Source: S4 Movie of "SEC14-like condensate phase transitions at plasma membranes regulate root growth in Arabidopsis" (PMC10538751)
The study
The authors examine SFH8, a lipid-binding protein of the plasma membrane in Arabidopsis thaliana root cells, and its relation to the protease separase and its partner kinesins. They use live imaging, mutants and purified proteins to study its physical state and its role in root development.

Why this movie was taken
It is one of several close-up films of SFH8 at the plasma membrane of living roots, made by total internal reflection fluorescence microscopy (TIRFM), which lights only a shallow layer near the coverslip. SFH8 is probably tagged with the fluorescent protein mNeon, in seedlings about 3 to 5 days after germination, in outer cells of the distal root meristem; the caption does not give the exact line or region. There is one panel of 218 by 199 pixels and 500 frames. The colours (dark green, magenta, orange) are not explained; they may be an intensity scale, with orange brightest. The methods give 100 ms intervals for TIRFM time-lapses, but not for this file specifically. No clock or scale bar is visible in the two frames seen.

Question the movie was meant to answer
How is SFH8 signal arranged at the plasma membrane, and how does it behave over time?

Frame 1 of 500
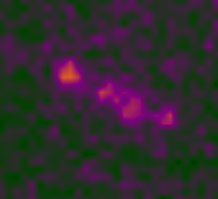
The plasma membrane of a living root cell carries SFH8 here in a few local concentrations rather than as an even coat. SFH8 belongs to the SEC14-like family, whose members in yeast and plants bind lipids such as phosphatidylinositol and help set phosphoinositide levels on membranes. That lipid identity in turn guides membrane traffic and polarity. The study links SFH8 to separase, a protease best known for cutting cohesin at anaphase, and to its partner kinesins, which could connect this membrane protein to microtubules.

TIRFM excites only the cell cortex, so the signal, probably SFH8-mNeon, should come from protein at or just beneath the membrane. The movie will test whether these assemblies stay put, exchange material, fuse or reorganise.

At the start, about four SFH8 assemblies lie roughly in a row. The brightest stands apart, probably holding the most protein, while the others are partly joined by weaker signal. This could be a chain of separate clusters or a discontinuous filament, and alignment along a cytoskeletal track is also possible. Each assembly spans only a few original pixels, so its outline, including the small dim pocket, says little about structure. One frame cannot show whether they are liquid or solid.

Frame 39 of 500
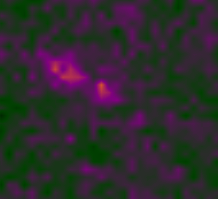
SFH8 keeps two strongholds at the membrane while the far half of the row is lost. The brightest assembly and its nearest neighbour hold nearly the same places and levels throughout, about 4 s if frames are 100 ms apart, so they are probably anchored, perhaps by lipids, the cortical cytoskeleton or the cell wall. The broad third assembly stays clearly occupied for about 2 to 2.5 s and then fades to less than half its starting level by frame 39. The end assembly remains near its place until about frame 34 and fades last.

The main site does not dim with them, so bleaching of the whole row is an unlikely cause. SFH8 may have left these two sites, or that end of the membrane may have retreated from the shallow lit layer. The row's alignment survives, which keeps a filament or shared track plausible.

Single frames in which an assembly vanishes and reappears, or looks split, are within the rapid flicker of so weak a signal. The split look of the main site at frame 39 is therefore not evidence of fission, and stable position alone does not make it solid.

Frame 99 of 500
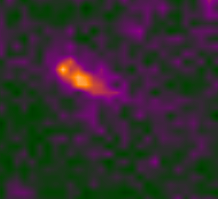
SFH8 favours first the neighbour, then the main site, and finally bridges the two. The neighbour strengthens to a peak near frame 60, when it matches the main assembly, then falls by about half as the main site brightens to its highest level so far, from about frame 75. By frame 99 weak signal fills the gap, making one elongated, uneven assembly. The gain argues against bleaching as the main driver. SFH8 may be arriving from the membrane or cytosol, or the membrane may be settling deeper into the lit layer.

Two other places light up on the way. Between about frames 50 and 69, roughly 2 s if frames are 100 ms apart, SFH8 forms a short side branch beside the neighbour, off the row's axis. Signal also extends past the main site, away from the neighbour, around frames 39 to 64 and again at 71 to 84. SFH8 is therefore not confined to one line, and the main site is probably not the line's end.

The joined body follows the original row and has not rounded up, which favours a filament or track but does not exclude liquid-like fusion. The peak of the bridge at frame 99 is partly a single-frame spike.

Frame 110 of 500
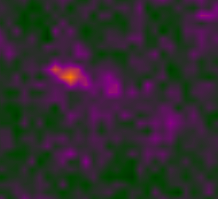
SFH8 keeps the elongated form, with the bridge weakening rather than breaking. Taken together, frames 99 to 104 show signal falling smoothly from the main site through the former gap to the neighbour. Over frames 105 to 110 a shallow dip appears between the two, but the gap stays well above background, all within about 1 s if frames are 100 ms apart. The link is therefore a real, lasting occupation of the stretch between the sites, although the extreme brightness at frame 99 was not sustained.

Partial separation along the same axis fits SFH8 held on one membrane domain or filament, with the middle less densely filled. It says little about liquid fusion either way, because the two sites are only a few resolution widths apart.

The dip at frame 105, the peak at 108 and the faint neighbour at 110 each last about one frame. That is probably too brief for much SFH8 to leave and be replaced. Photon noise and fluorophore blinking are likelier, since mNeonGreen is known to switch between bright and dark states (PMC6031688).

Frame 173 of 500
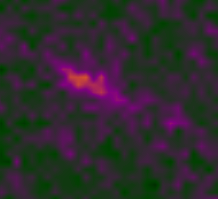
SFH8 first concentrates at its persistent site, then refills the row. The main assembly is strongest early and loses about a quarter of its signal by frame 160, while the neighbour and the gap hold only a weak, flat level. From about frame 168 the gap and the neighbour brighten together, and by 173 an elongated, lobed body runs from the main site to the neighbour and slightly beyond, about 6 s after frame 110 if frames are 100 ms apart.

The whole stretch brightens without a visible front, so SFH8 probably binds along an existing filament or elongated membrane domain. A filament settling into the lit layer would look similar. The weak main peak at 173 is brief, since the same site was much brighter one frame earlier. The body still does not round up, so it shows no sign of relaxing like a free droplet.

SFH8 also returns near the original end assembly, around frames 121 to 126 and again from about 156, supporting a longer, intermittently visible structure. A separate weak cluster well off the row recurs from about frame 121 to 163, so not all SFH8 lies on this line.

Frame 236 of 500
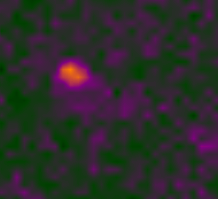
SFH8 keeps its row arrangement through a deep, brief loss of signal, then ends with the main site dominant. At frame 183 a compact main cluster and a neighbouring segment are both clear. From about 188 they fade together and by 192 to 198 leave only a diffuse haze. By 200 they are returning, and by 205 both are back near their former places, linked and at their brightest of the interval.

Recovery of the same pattern within about 1 s, if frames are 100 ms apart, argues against bleaching and makes dissociation and rebuilding unlikely. The original end site stays lit as the row fades, so the lamp or the whole field did not simply fail. A local retreat of the membrane out of the lit layer fits best, although local SFH8 release is not excluded.

After the recovery the end site fades, and from about frame 210 weak SFH8 appears farther out on the same line, roughly one main-to-neighbour spacing beyond it, and it is still there at 236. The neighbour declines from about 225 while the main cluster stays bright. The compact outline is near the resolution limit and does not demonstrate droplet rounding.

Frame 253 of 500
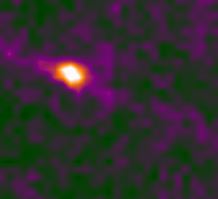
SFH8 builds up strongly at its main site while the neighbour stays weak. The gain is steady through frames 242 to 250 and reaches its peak over 251 to 253, about 1.7 s in all if frames are 100 ms apart. Signal there ends more than half again as strong as at the start. The peak lasts several consecutive frames and at its centre exceeds what the display can show, so it is not a noise spike. SFH8 may be accumulating there, or that patch of membrane may have settled closer to the coverslip.

The stretch just past the main site, on the side away from the neighbour, brightens with it from about frame 243, appearing as a faint spot or a joined arm. The filament or membrane domain therefore probably continues past the main site. Capture of a small cluster would look similar, but no continuous approach is visible.

The neighbour and the far part of the line do not gain in step: the far patch remains visible until about 249 and then fades. That argues against a field-wide change in illumination, and the gain argues against bleaching dominating.

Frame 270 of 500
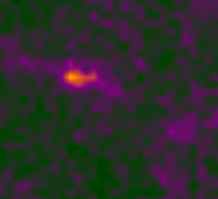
SFH8 holds its high level at the main site and begins to spread toward the neighbour. Across this interval, about 1.7 s if frames are 100 ms apart, the main cluster stays far brighter than before the build-up, declining only a little from its peak near 253. The accumulation was therefore lasting, not a single flash. The edge of the main cluster on the neighbour's side also moves outward slightly after about frame 255, as the near part of the gap fills.

The weak, two-lobed forms at 259 and 270 each last one frame and are bracketed by bright, compact ones. Fluorophore fluctuation or noise explains them better than fission and refusion.

SFH8 also marks the stretch past the main site, away from the neighbour, until about frame 267. With signal reaching out on both sides, the main site looks like a densely occupied part of a longer filament or membrane domain. A diffuse patch recurs well beyond the neighbour, roughly along the same line, perhaps part of that structure or a separate weak SFH8 domain.

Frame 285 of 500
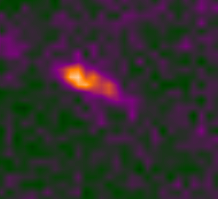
SFH8 spreads from its main site toward the neighbour, forming one elongated assembly again. The main cluster stays bright while the stretch beside it fills progressively: the edge of strong signal creeps outward through frames 270 to 280 and then advances faster, reaching the neighbour's position by about 285. This takes about 1.5 s if frames are 100 ms apart. The faint separate spot on the neighbour's side at 277 fits weak SFH8 already lying ahead of that edge.

The main site loses little as the gap fills, so SFH8 is probably arriving as well as redistributing. It may be spreading along an existing filament or elongated membrane domain, or an assembly may be lengthening from the main cluster. Membrane settling progressively into the lit layer, from the main site outward, would look similar.

The growing body follows the row's axis and does not round up, which still favours an elongated scaffold over a free droplet. The diffuse patch beyond the neighbour is faint or absent in most frames here, so its connection to this structure is unsupported.

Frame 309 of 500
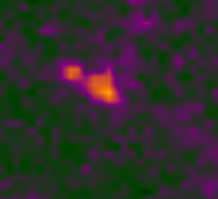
SFH8's balance shifts along the row: the spread that began at the main site reaches past the neighbour, and the neighbour then becomes the larger and slightly brighter assembly. The leading edge of signal continues outward until about frame 295, while the main cluster falls by roughly a third from its level near 289. By 297 to 301 the row is a beaded chain. By 305 to 309 a dim gap separates a smaller main cluster from a broadened neighbour, about 2.4 s after frame 285 if frames are 100 ms apart.

Opposite trends at the two sites, sustained over many frames, cannot come from uniform bleaching or a field-wide focus change. SFH8 may be spreading along a shared filament or membrane domain and settling at the neighbour, or leaving one site while binding at the other. No discrete cluster can be followed across. Local membrane tilt, lifting one end and lowering the other, would look similar.

The main site keeps its place throughout. The beaded chain again favours several sites on one elongated structure over a rounding droplet.

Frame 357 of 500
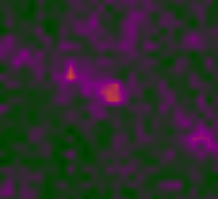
SFH8's shift toward the neighbour lasts, and a far part of the line then lights up. The neighbour leads from about frame 305 to 329, more than 2 s if frames are 100 ms apart. Around 331 to 350 the strongest signal alternates between the main site and a bead just beside it, and by 352 to 358 the row shows a main cluster and a broad neighbour again. The row as a whole dims by about a quarter to a third after 320 but stays clearly occupied. The very weak look at 357 is exaggerated by frame-to-frame flicker. Release of SFH8, retreat from the lit layer or bleaching could explain the slower dimming.

Well beyond the neighbour, close to the row's extended axis, SFH8 signal more than doubles within about 1 s around frame 320 and then remains to the end of the interval. This is about one main-to-neighbour spacing past the original end assembly, where weaker signal was seen around frames 210 to 250. It brightens as the row dims, so a field-wide lapse or general bleaching is unlikely.

A longer structure is therefore plausible, although the stretch between stays mostly unlabelled.

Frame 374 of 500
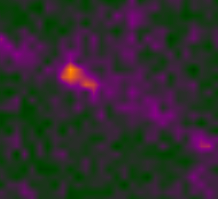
SFH8 stays on the row throughout, and its balance drifts back to the main site. Just after frame 357 the row reads about as bright as just before it, so the weak forms at 357 and 358 were brief dips rather than a loss followed by rebinding. Over the next 1.7 s, if frames are 100 ms apart, the main site gains slightly while the neighbour's outer part falls by about a third. By 374 the main cluster is strongest, with a short tail.

The outer part fades in place rather than gliding inward. SFH8 may be leaving those sites, or that stretch may be tilting out of the lit layer.

The far patch keeps a steady average level here. Its peak at 368 and near-absence at 371 are single frames and do not show independent regulation. From about 371 faint SFH8 appears between the neighbour and the far patch, and weak signal touches the line beyond the main site. These hint at one longer structure, although both are close to background.

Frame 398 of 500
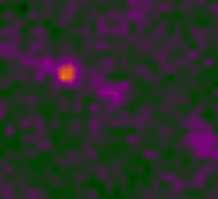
SFH8 stays concentrated at the main site while the neighbour fades, and the row looks more like part of a longer structure. Averaged over several frames, the main cluster holds a slightly higher level from about frame 383, whereas the neighbour and the link to it lose about a third between 375 and 398, some 2.4 s if frames are 100 ms apart. The changing forms at 378, 382, 386 and 390, separate, dim or linked, are mostly frame-to-frame flicker on that slow trend and do not make a cycle of SFH8 binding and release.

Faint SFH8 persists at one place between the neighbour and the far patch, clearest from about 371 to 390 and fading afterwards. Its return to the same spot in many frames makes it credible. The far patch holds a steady, moderate level to the end, so it is not bleaching quickly or following the neighbour's decline.

SFH8 probably occupies spaced sites on one long filament or membrane domain, although unconnected clusters in line remain possible. Near 398 weak signal begins to extend past the main site, away from the neighbour.

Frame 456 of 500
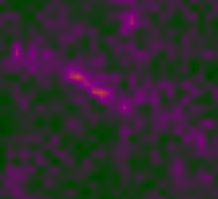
SFH8 spreads from a dominant main cluster into a thinner, longer line. The main cluster loses about half its signal between frames 398 and 456, roughly 6 s if frames are 100 ms apart, while the neighbour holds nearly constant and is the brighter of the two from about 448. At 456 the two are linked and similarly bright, with an outer bead beyond.

Beyond the main site, away from the neighbour, SFH8 signal appears from about 398 and is seen through most of the interval as a weak band reaching far along the same axis. This is the line's main gain. Bleaching may contribute to the main cluster's loss, but it cannot produce the new signal.

The far patch stays bright and steady until about 440 and then halves within about 1 s. As it falls, weak signal runs most of the way from the neighbour to it, from about 441 to 456. SFH8 may be spreading along the line from its denser places, or binding anew to a long filament or membrane domain, though membrane undulating through the lit layer remains possible.

A weak cluster well off the axis, where such signal has appeared before, returns at 430 to 447.

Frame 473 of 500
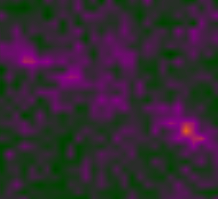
SFH8 is now thinly spread over a long line, and its far-end signal moves inward. The main site and the neighbour are both modest and change little on average, and a spot past the main site, on the side away from the neighbour, is nearly as bright as the main cluster. The bead's disappearance at frame 465 and the main site's lone peak at 470 are single-frame flickers.

At the far end, the patch that had been bright earlier stays weak and broad through about 465. From about 467 to 473 a new peak forms on its inner side, about half a main-to-neighbour spacing closer to the neighbour, and is strongest at 473. SFH8 may have shifted along the line, or it may be leaving one site and binding a nearer one. The two cannot be told apart, because weak signal covers the whole stretch. Nothing is seen crossing from the neighbour to this end.

Off the line, a faint streak at 465 lies between the earlier off-axis cluster and a place nearer the row. By 473 weak SFH8 sits at that nearer place, which was dark before, so it is not a return of the old cluster.

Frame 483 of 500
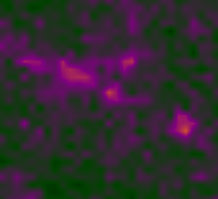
SFH8 occupies almost the whole line, and its far-end signal continues to settle closer to the neighbour. By frame 483 signal marks the stretch past the main site, the main site, the neighbour's inner bead and the far end, about 1 s after 473 if frames are 100 ms apart. Averaged over a few frames, the main site and its extension change only modestly, so the line was occupied throughout rather than emptied and refilled. The dim look at 476 is no larger than ordinary frame-to-frame fluctuation and does not affect the far end, so it needs no shift of focus.

At the far end, the strongest signal moves a little farther inward as its outer part fades, and it is compact and bright at 483. This continues a trend several frames old, and it fits SFH8 redistributing along the line or exchanging between neighbouring sites. The bead's one-frame loss at 481 is too brief to interpret.

Off the line, SFH8 at the place newly lit near 473 roughly doubles and becomes a compact cluster, clear at 478 and again at 483. It resembles a separate new binding site more than an extension of the row.

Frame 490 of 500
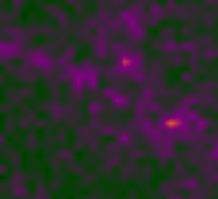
SFH8 keeps its spaced sites along the line, and the far end is now as strong as the main site. Averaged over this 0.7 s, if frames are 100 ms apart, the main site and the neighbour's bead are weak and fairly constant, while the far-end peak is compact and a little closer to the neighbour than before. Signal at the farther-out place that was bright earlier has dropped to near background.

The alternating appearances are mostly rapid flicker: the bead outshining the main site at 485, the main peak at 489 and its collapse at 490. Flicker at separate sites is largely uncorrelated from frame to frame, and isolated SFH8 clusters in another of the study's films flicker in the same way. Few fluorophores, blinking and photon noise explain it better than SFH8 exchange or a shared change in focus. The recurring positions are the firmer evidence for an elongated scaffold or membrane domain.

The off-axis cluster stays lit near one place throughout, brightest at 483 to 485, supporting a separate site near the row.

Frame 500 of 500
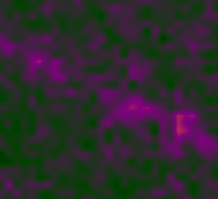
SFH8 ends the movie spread thinly along most of the line, with its strongest signal at the far end rather than the main site. From about frame 488 the far end exceeds the main site and stays ahead. Its peak now lies close to where the original end assembly stood, slightly farther out.

The main site is weak but still occupied: it was clear at 498, so its near-absence at 500 is probably one frame's flicker. Over 496 to 500 the stretch past the main site is about as bright as the main site itself. Between the neighbour and the far end, signal rises over the last half second, if frames are 100 ms apart, and at 500 a broad assembly fills much of this gap, where the original third assembly stood. With that, SFH8 traces a nearly continuous line.

A filament or elongated membrane domain, thinly covered by SFH8, fits this best, and nothing rounds up. Bleaching may have helped dim the main site but cannot explain the gain at the far end. Neither the scaffold nor a liquid or solid state is proven.

The off-axis cluster stays lit until about 495 and weakens toward the end.

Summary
SFH8, a SEC14-like lipid-binding protein, begins as a short row of clusters at the plasma membrane and ends as a thin, nearly continuous line. Times assume 100 ms per frame (about 50 s in all). At the start, four assemblies lie in a row; the third and end ones fade within about 4 s. The main site and its neighbour persist, apart from a loss of about 1 s at 19–20 s (frames 188–199), probably a local retreat from the lit layer. From 24 to 29 s the main site is brightest (242–291). Signal then spreads from it to the neighbour, which leads from 30.5 to 33 s (305–329).

Afterwards the line lengthens. A far patch lights at about 32 s and lasts until 45 s, roughly one main-to-neighbour spacing beyond the original end assembly. Signal appears past the main site from about 40 s. From 47 s the far-end signal lies farther inward, near the original end place, and by 49 s it is the strongest on the line. The main site ends weak but still occupied.

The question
The movie answers partly. SFH8 is arranged as elongated or beaded assemblies along one axis, not as an even coat, and averaging successive frames shows that axis reaching across the field by the end. Over seconds its brightness is redistributed: clusters fade, the gap between two fills progressively (about 250–295), and new stretches light up. Positions recur, but they are not all fixed, since the far-end peak shifts (440–490).

Most single-frame splitting, linking and vanishing is flicker: it is largely uncorrelated between separate sites, and isolated SFH8 clusters in another of the study's films flicker similarly. Linked bodies never visibly round up, and the row gives way to a line, which fits filament-like or scaffolded SFH8 better than freely fusing droplets. Physical state is not established, because assemblies are near the resolution limit and no recovery after bleaching was measured. Binding and release cannot be separated from local membrane movement.

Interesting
First, a compact row becomes a longer, thinner line while the main cluster loses more than half its signal (398–500). SFH8 could be spreading from clusters along a filament, or binding a filament already there. I am moderately confident of the lengthening, less so of the cause. Two-colour TIRFM with microtubule, actin or phosphoinositide markers, plus oryzalin or latrunculin B, would test it.

Second, signal spreads outward from the bright main site and then settles at the neighbour (250–329). This could be SFH8 moving along the line, or membrane settling gradually into the lit layer. Confidence is moderate for the spread and low for transport. Photobleaching the main site just before such a spread, single-molecule tracking and an inert membrane reference would separate these.

Third, SFH8 also appears off the line: a side branch at about 5–7 s (50–69), a recurring distant cluster (about 121–163 and, on and off, 274–447), and a new cluster nearer the row from about 47 s (473–495). Confidence is moderate that these are real and low on what they are. A wider field with brighter labelling, compared with untagged roots, would show whether such branches are common.

